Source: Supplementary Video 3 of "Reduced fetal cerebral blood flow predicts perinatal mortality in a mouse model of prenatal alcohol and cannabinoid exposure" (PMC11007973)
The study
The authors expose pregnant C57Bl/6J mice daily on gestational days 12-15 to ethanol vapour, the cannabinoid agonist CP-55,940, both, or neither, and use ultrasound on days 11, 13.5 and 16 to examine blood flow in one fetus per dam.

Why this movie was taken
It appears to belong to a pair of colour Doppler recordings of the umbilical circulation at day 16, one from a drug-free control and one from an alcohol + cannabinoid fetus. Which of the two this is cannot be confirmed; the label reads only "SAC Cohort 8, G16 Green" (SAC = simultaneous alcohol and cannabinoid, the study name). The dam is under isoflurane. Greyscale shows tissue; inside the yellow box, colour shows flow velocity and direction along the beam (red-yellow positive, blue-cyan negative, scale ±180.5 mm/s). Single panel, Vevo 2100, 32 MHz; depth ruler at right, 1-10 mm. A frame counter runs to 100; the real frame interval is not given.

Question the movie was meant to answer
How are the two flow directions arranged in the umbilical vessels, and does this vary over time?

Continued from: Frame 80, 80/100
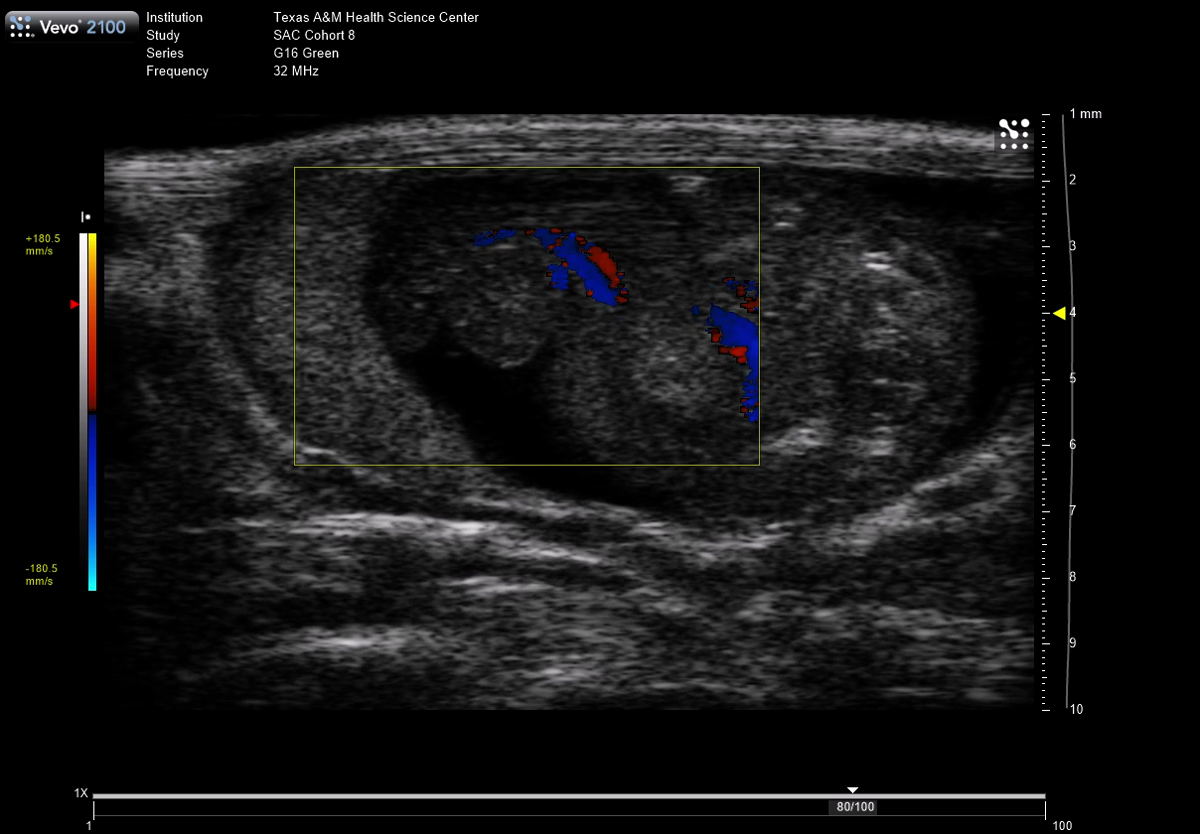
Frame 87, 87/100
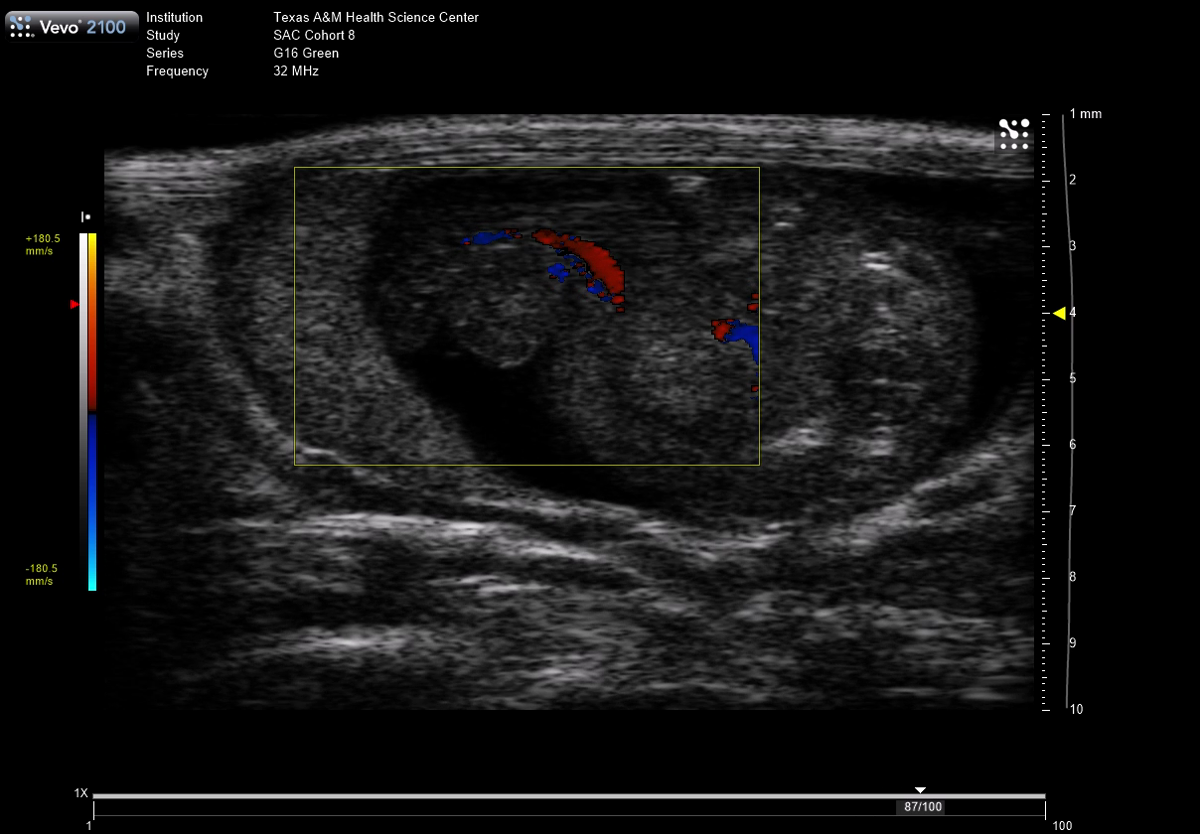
The umbilical artery completes a beat and runs down again while the dam is still between breaths, with fetal and maternal outlines almost motionless. Its negative band is broadest one frame after the last note, eight frames after the previous peak, still wide in the next, then breaks into fragments that linger. The presumed vein broadens until clock 85, four frames after the peak, then narrows over the next two frames although the artery stays sparse. Negative flow past the shallow bend swells and shrinks on nearly the same schedule, so venous return is continuous but not steady.

In the presumed trunk, the deep negative patch peaks with the artery and falls at nearly the same rate, almost vanishing by clock 86. A shallower negative patch instead grows until clock 85 and then fades, as the cord vein does, so it may be a vein; a positive patch is briefly strong at clock 86. Atrial contraction at the end of filling could slow these venous streams together, but that is a guess. Now a negative patch reappears against the colour-box edge, the shallower flecks vanish and the artery is still sparse, as at clock 63. That recurrence in still tissue makes flicker less likely; an arterial surge within a frame or two would support an early trunk onset.

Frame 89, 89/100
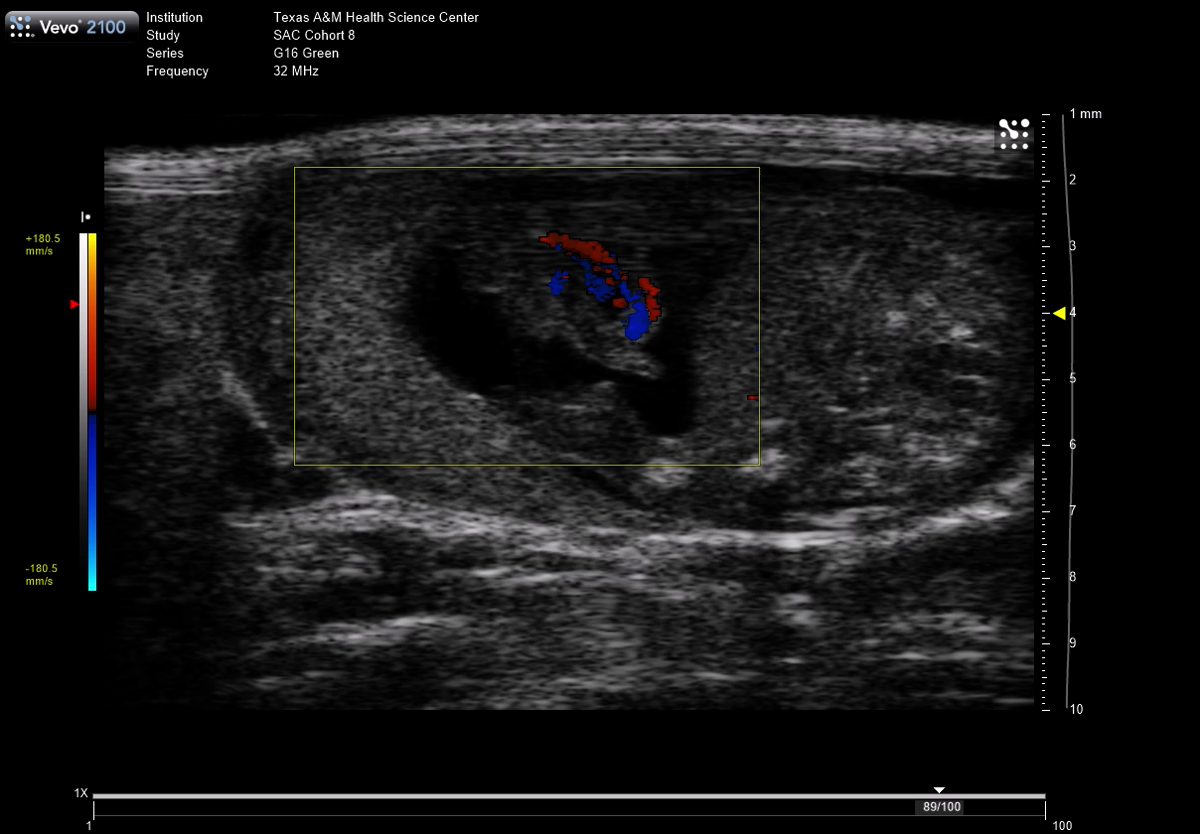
The dam probably takes a fourth breath, just as the umbilical artery is due to pulse. The maternal layers and fetal echoes shift modestly for one frame. The conceptus then swings abruptly, opening amniotic fluid on both sides of the echogenic structure beneath the cord, about 24 frames after the third breath.

The presumed artery's fragments thicken before that abrupt swing, then a compact negative patch forms at the cord's deep end. Because some rise precedes the large displacement, a real pulse probably contributes, with beam alignment shaping the patch. Beats near eight frames and breaths near 24 would put every third pulse in a breath, explaining why these patches keep recurring there; timing alone cannot separate the causes.

The presumed vein still carries positive flow, now as a shallow arc and a separate outer strip, probably cut obliquely. Trunk flow collapses as the modest shift begins, so the predicted order gets only weak support.

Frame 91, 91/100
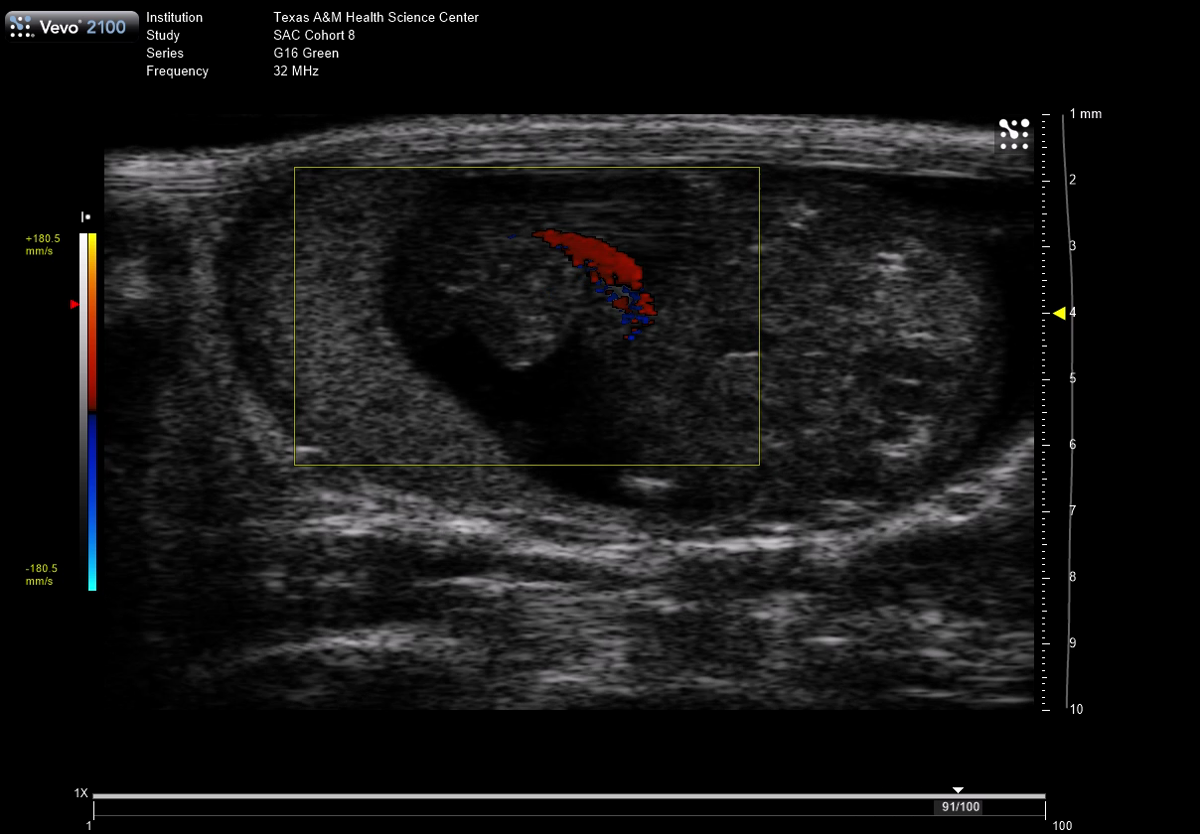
The dam's fourth breath is probably ending, carrying the conceptus back toward its resting position just as an arterial pulse would be running down. Fetal and maternal echoes drift only modestly for one frame, then rearrange abruptly: the fluid beside the cord's deep end gives way to the presumed trunk, and the echogenic structure gives way to a rounded mass with fluid beneath it, as after the second and third breaths. The trunk echoes do not yet match the resting section, so the return is incomplete.

The presumed vein first fills its gap into a continuous outer arc, then broadens as the negative signal declines, so its earlier break was not interrupted flow. During the quieter frame, the fetal-side cluster and shallower arterial fragments fade while the compact deep patch persists. That patch becomes flecks only with the abrupt shift, unlike its earlier decline after the third breath, so realignment probably contributes. Yet two strong frames followed by fragments also roughly match the still-tissue beat at clocks 81-87. A surge near clock 97 would support the eight-frame rhythm.

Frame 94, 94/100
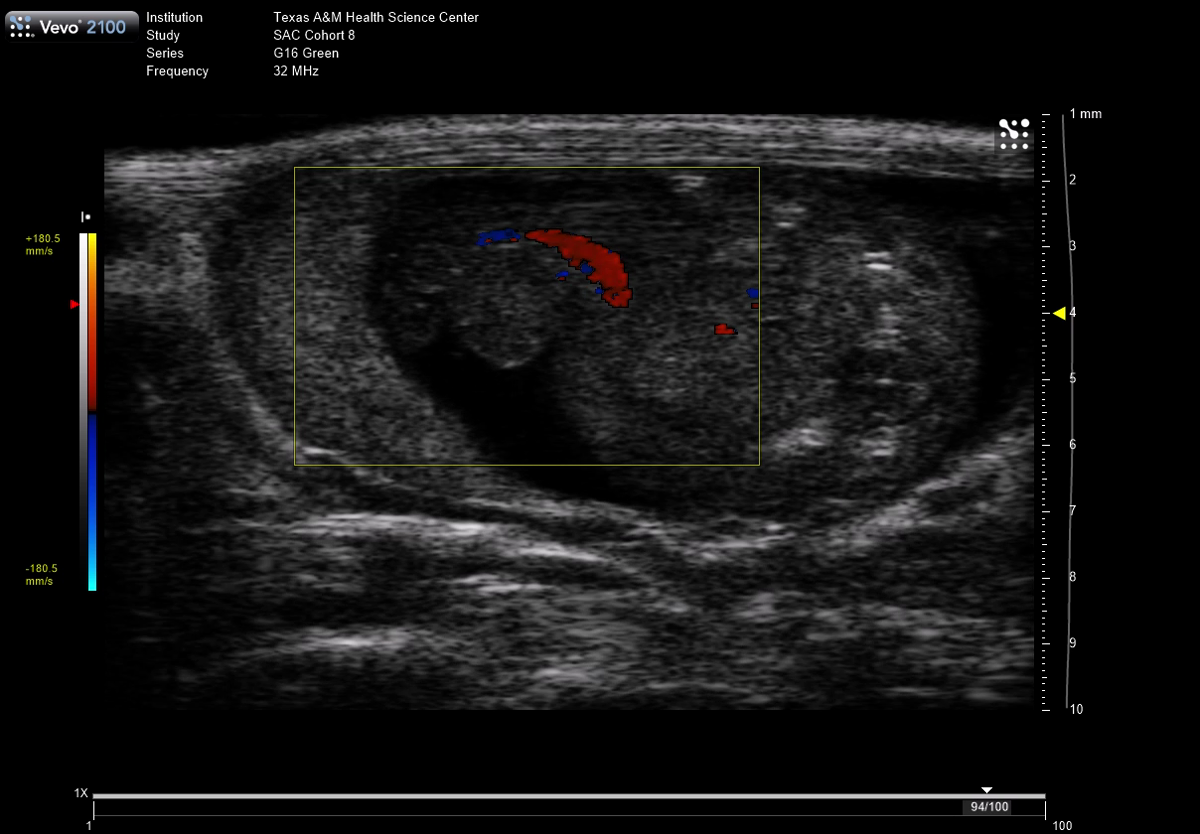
The dam's tissues finish settling after the fourth breath while the umbilical artery runs in its low-flow phase. The skeletal echoes in the presumed fetal trunk and the maternal layers rearrange again in the first frame, shift less in the second, and are almost still in the third.

The presumed vein keeps a continuous positive stream, broadest early and a little narrower now. Negative flow past its shallow bend returns from a speck to a strip as the plane settles, so its loss during breaths was probably lost alignment, not interrupted venous return. The arterial flecks at the cord's deep end disappear with the movement, leaving only a few along the inner side.

In the trunk, a negative speck appears against the colour-box edge, then grows in near-still tissue with a small separate positive patch. A similar positive patch was present before the pulse at clock 81, perhaps a heart chamber or large vessel late in its filling. An arterial surge near clock 97 would still be the test.

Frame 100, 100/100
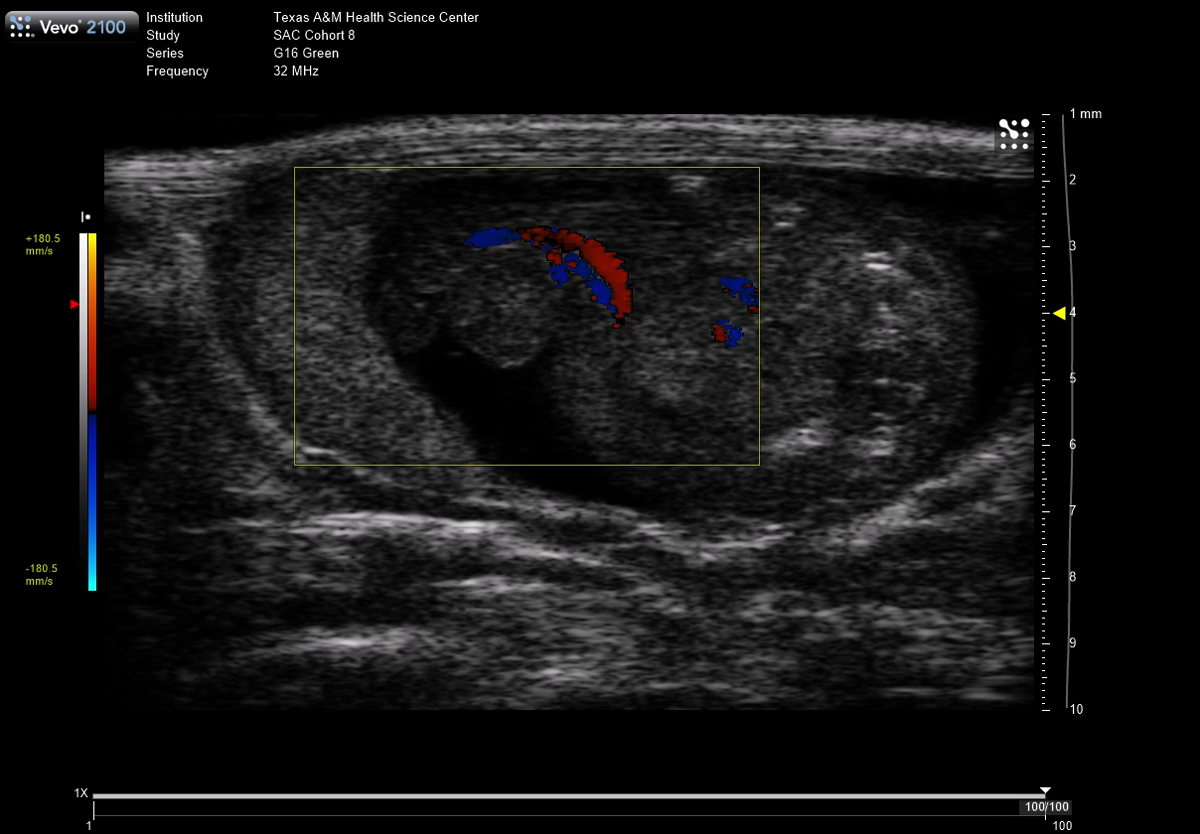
The fetal heart sends another pulse down the umbilical artery exactly where the eight-frame rhythm predicted, with fetal and maternal outlines almost motionless. Peaks near clocks 81 and 97 leave room for one beat near 89, so a real pulse probably contributed to the negative patch during the fourth breath. Arterial flow rises from flecks to its broadest band within two frames, then declines more slowly to fragments, as expected of brisk ejection followed by run-off into the placental bed.

In the presumed trunk, a deep negative patch precedes the arterial band by one frame, peaks with it, and fades slightly faster, while a shallower negative patch grows as the artery declines. The deep one would suit an outflow vessel or the aorta and the shallower one a vein, though the box edge still hides their identity.

The presumed vein flows throughout but shrinks by a third at clock 95, before the arterial band appears, is thinnest at the peak and broadens again afterwards. The cord thus pairs strongly pulsatile outflow with continuous return that waxes and wanes out of step with it; this recording alone cannot reveal a drug effect.

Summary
The umbilical cord pairs pulsatile outflow with continuous return. The fetal heart probably drives oxygen-poor blood through the inner, negative stream, the presumed artery, while the outer, positive stream, the presumed vein, brings blood back from the placenta.

The artery is broad at clock 1 and pulses repeatedly, with surges in nearly still tissue near clocks 8, 24, 32, 49, 57, 73, 81 and 97. They fit one eight-frame rhythm; the missing beats fall in or near the dam's probable breaths. Between pulses arterial flow drops to fragments or below detection, as expected when placental resistance slows run-off. The vein carries flow throughout but waxes and wanes out of step: thinnest at the arterial peak, broadest about four frames later, shrinking again before the next surge.

In the presumed fetal trunk, a deep negative patch rises up to a frame before the cord artery, while a shallower one follows the vein's timing. The breaths (clocks 15-21, 40-45, 64-69 and 88-93) swing the conceptus through the scan plane without showing that blood stopped, and a slower slide near clocks 27-31 leaves it in a new resting section. Treatment group and real frame interval remain unknown.

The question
The movie answers the arrangement clearly and the variation over time partly. Two opposed streams lie side by side along a curve, negative inside and positive outside, with a further negative segment past the shallow bend. That segment swells with the positive stream, so it is probably the vein at a different beam angle.

Their order stays the same outside the breaths, but their balance changes within each beat: both are strong at clock 1, the positive stream dominates at clocks 30, 62 and 100, and the negative stream is broad with a thin positive strip at clock 80. Frames 49-62, 71-87 and 94-100 show this best in quiet tissue. Vessel identity is inferred, and neither heart rate, true diastolic flow nor a drug effect can be determined.

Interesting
1. Fetal pulses and maternal breaths run at three to one, with breaths 24 frames apart. A companion recording with the same label, gated on a middle cerebral artery, shows a fetal beat near 147 per minute and 34 breaths per minute, about four to one, so fixed coupling is unlikely. If either rate held here, a frame lasts about 50-75 ms and the beat is well sampled. Published isoflurane rates rise from about 148 at day 14.5 to over 200 at day 17.5 (PMC3951091). A timestamped recording with maternal ECG and respiration would settle this.

2. The vein, its segment past the bend and the shallower trunk patch all shrink one to three frames before each arterial surge, while the artery is still weak. Atrial contraction could briefly hold back return, since atrial filling waves dominate in mouse fetuses (PMC3951091), or arterial pulsation could act through the cord and placenta, as proposed for the human cord (PMC13607996). Shared pixels add to the narrowing at the peak. Confidence is good for the timing, low for the cause. Pulsed Doppler of vein, ductus venosus and mitral inflow would test it.

3. A small, mostly negative cluster persists on the fetal side of the artery and often strengthens with it. It could be a cord loop or a vitelline vessel, since the mouse yolk sac circulation persists late in gestation. Confidence is low. Three-dimensional Doppler tracing, or vascular casting afterwards, would identify it.

